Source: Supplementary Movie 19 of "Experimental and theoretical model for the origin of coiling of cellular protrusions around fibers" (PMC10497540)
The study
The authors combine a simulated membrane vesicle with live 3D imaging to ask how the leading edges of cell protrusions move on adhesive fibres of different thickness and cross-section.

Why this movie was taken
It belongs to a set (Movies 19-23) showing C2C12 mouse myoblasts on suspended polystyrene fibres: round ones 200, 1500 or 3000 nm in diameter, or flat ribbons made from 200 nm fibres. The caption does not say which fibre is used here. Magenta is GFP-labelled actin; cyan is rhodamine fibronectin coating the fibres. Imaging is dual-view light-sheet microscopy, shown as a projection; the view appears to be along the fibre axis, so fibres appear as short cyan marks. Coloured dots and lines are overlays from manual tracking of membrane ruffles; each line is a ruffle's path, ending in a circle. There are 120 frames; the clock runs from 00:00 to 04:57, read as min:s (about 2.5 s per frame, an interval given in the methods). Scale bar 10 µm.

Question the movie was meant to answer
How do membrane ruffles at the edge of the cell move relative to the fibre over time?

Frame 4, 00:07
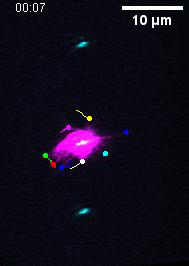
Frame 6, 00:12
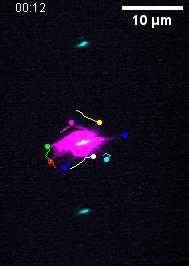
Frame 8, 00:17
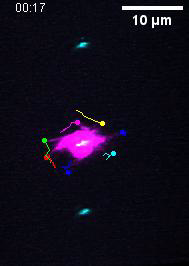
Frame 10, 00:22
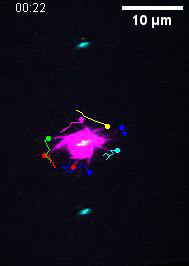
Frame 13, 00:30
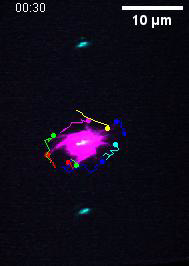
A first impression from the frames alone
Ruffles seem to pause repeatedly at the angles where the fibre's long axis points. The frames show several separately tracked protrusions dwelling at similar angles around the fibre. The far spike sits about 13-16 degrees above horizontal at 00:07-00:17, the leading ruffle at about 16 degrees around 02:32-02:57, and its follower at about 7-16 degrees from 02:52 to 03:40. The fibre mark is itself tilted by roughly 15-20 degrees, by eye. The near-flank arm and its ruffles linger at the opposite end, roughly 185-200 degrees, through much of 00:12-00:57. Models and the framing of this study suggest that fibre cross-section affects coiling. I infer that a sharp or flattened edge could act as a place where sideways motion halts, so the stalls would be set by geometry rather than being random. Against this, the top protrusion dwells for a long time near the short axis, and the elongated mark could be optical blur shared by all three fibres.

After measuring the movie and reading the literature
Ruffle pauses do not reveal fibre edges
In one movie cell ruffles do linger where the streak-shaped fibre mark points (9 of 19 pauses), but the fibre is listed as a 200 nm round one whose streak is probably optical, the other 10 pauses are elsewhere, and the alignment disappears without one cell arm, so edges stopping ruffles is not shown.

What could not be done comes first. No one measured this fibre's cross-section, and the ribbon movie is seen side-on, so trapping at an edge is not directly tested.

In this movie a myoblast tip surrounds a fibre seen end-on while ruffles sweep round it. The first reader saw ruffles lingering where the streak-shaped fibre mark points and proposed that a flattened edge halts them.

The angles are right. The far spike sat at 9-16 degrees, the late leader at about 10-32, its follower at 5-21, and near-flank ruffles at about 165-222, against a mark tilt of 17-21.

The shape behind the explanation is not supported. The supplement lists this as a 200 nm fibre, which the paper calls round. The streak is roughly 0.85 by 0.38 micrometres, about four times too long, and bare and gripped fibres share its tilt. I infer blur or oblique projection, but the stated resolution is isotropic and no bead image exists to check.

The preference depends on what is counted. In 19 curated tracks, 35% of time lies within 20 degrees of the axis against 22% expected, p=0.11. Leaving out the durable top protrusion gives 47%, p=0.003, or 0.044 allowing any axis, which favours the reader. Leaving out the two near-arm tracks instead gives 25%, p=0.38. Nine of 19 stalls, from six tracks, lie near the long axis, three near the short axis and seven elsewhere. Motion is slowest at the short axis, because of the top protrusion, though it is a little slower at the long axis than in between. Two near-arm tracks crossed the long axis slowly, again in the reader's favour.

The one comparable movie, Movie 20, leans the same way without significance: 33% against 22%, p=0.13, four of 12 stalls. On the listed-round 1500 nm fibre ruffles also stall, 16 times, so pausing itself is not special to this fibre; its hole is only roughly round, 1.28 to 1.

The paper reports reduced coiling on ribbons and plots angular traces, including low-persistence ones on 200 nm fibres. I found no dwell analysis against cross-section there, nor in passages of two related papers.

I conclude that the pauses are real, and that their match to a fibre edge most likely comes from reading optical elongation as shape, with one persistent arm supplying much of the alignment. What makes the ruffles pause is untested. Edge-trapping gets about 5%. The decisive test is ribbons imaged end-on at known tilts, with electron microscopy of the same fibre.

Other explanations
1. Real edge-trapping on a flattened fibre: about 5%. For: 9 of 19 stalls near the axis; p=0.003 without the top protrusion. Against: listed as 200 nm round; p=0.11 with every track, p=0.38 without the near arm; slowest motion is at the short axis.
2. Visibility or hand-tracking bias along the streak: about 25%, compatible with the best explanation. For: same-sign excess in both 200 nm movies; tracking was manual on projections and a referee raised bias. Against: not significant in Movie 20; not tested.
3. One persistent near arm counted through red and green tracks: about 60%, compatible with the best explanation. For: removing them removes the excess; one broad actin band near 190-200 deg in frames 1-35. Against: blue, yellow and white pause separately on the far side.
4. Fibre mislabelled and really a ribbon: about 3%. For: long width near 0.85 um. Against: caption. Shared tilt does not exclude it, since ribbons flattened together could share one.

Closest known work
Nearest: PMC10497540 (source, opened): same cells and movies; ribbons reduce coiling; angle-time traces and persistence plotted. Differs: nothing on pauses at cross-section ends. Left as new: only a weak, single-arm-dependent dwell bias, not an established finding.
PMC9982589 (opened, passages): cyclic coiling at protrusion tips on 135 and 500 nm fibres, reduced without IRSp53; measures coil width, not angular dwell.
PMC8960877 (opened, passages): filopodial tips sweep and rotate at about 0.1-0.5 deg/s; not on fibres.

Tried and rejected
- First dot detection was sparse; replaced.
- Automatic tracks contained trail-crossing and duplicate detections (p=0.026; a check: p=0.046). Frames were viewed and tracks curated (p=0.11 with all). Curation was by hand; the actin ridge stands for the top protrusion in frames 20-110, where dots are hidden by their own trail.
- Earlier stall count 10 of 23 is replaced by 9 of 19.
- First Movie 20 centre was pulled off by overlays; set by eye in a check. Movie 20 and 22 tracks were not curated.
- Actin kymographs: long-axis signal exceeds short-axis in Movie 19 (33.7 against 10.9), which favours the reader, but not in Movie 20 (13.5 against 15.5); overlay remnants contaminate both.
- Treating Movie 22's fibre as perfectly round was dropped: its hole measured 1.28:1.

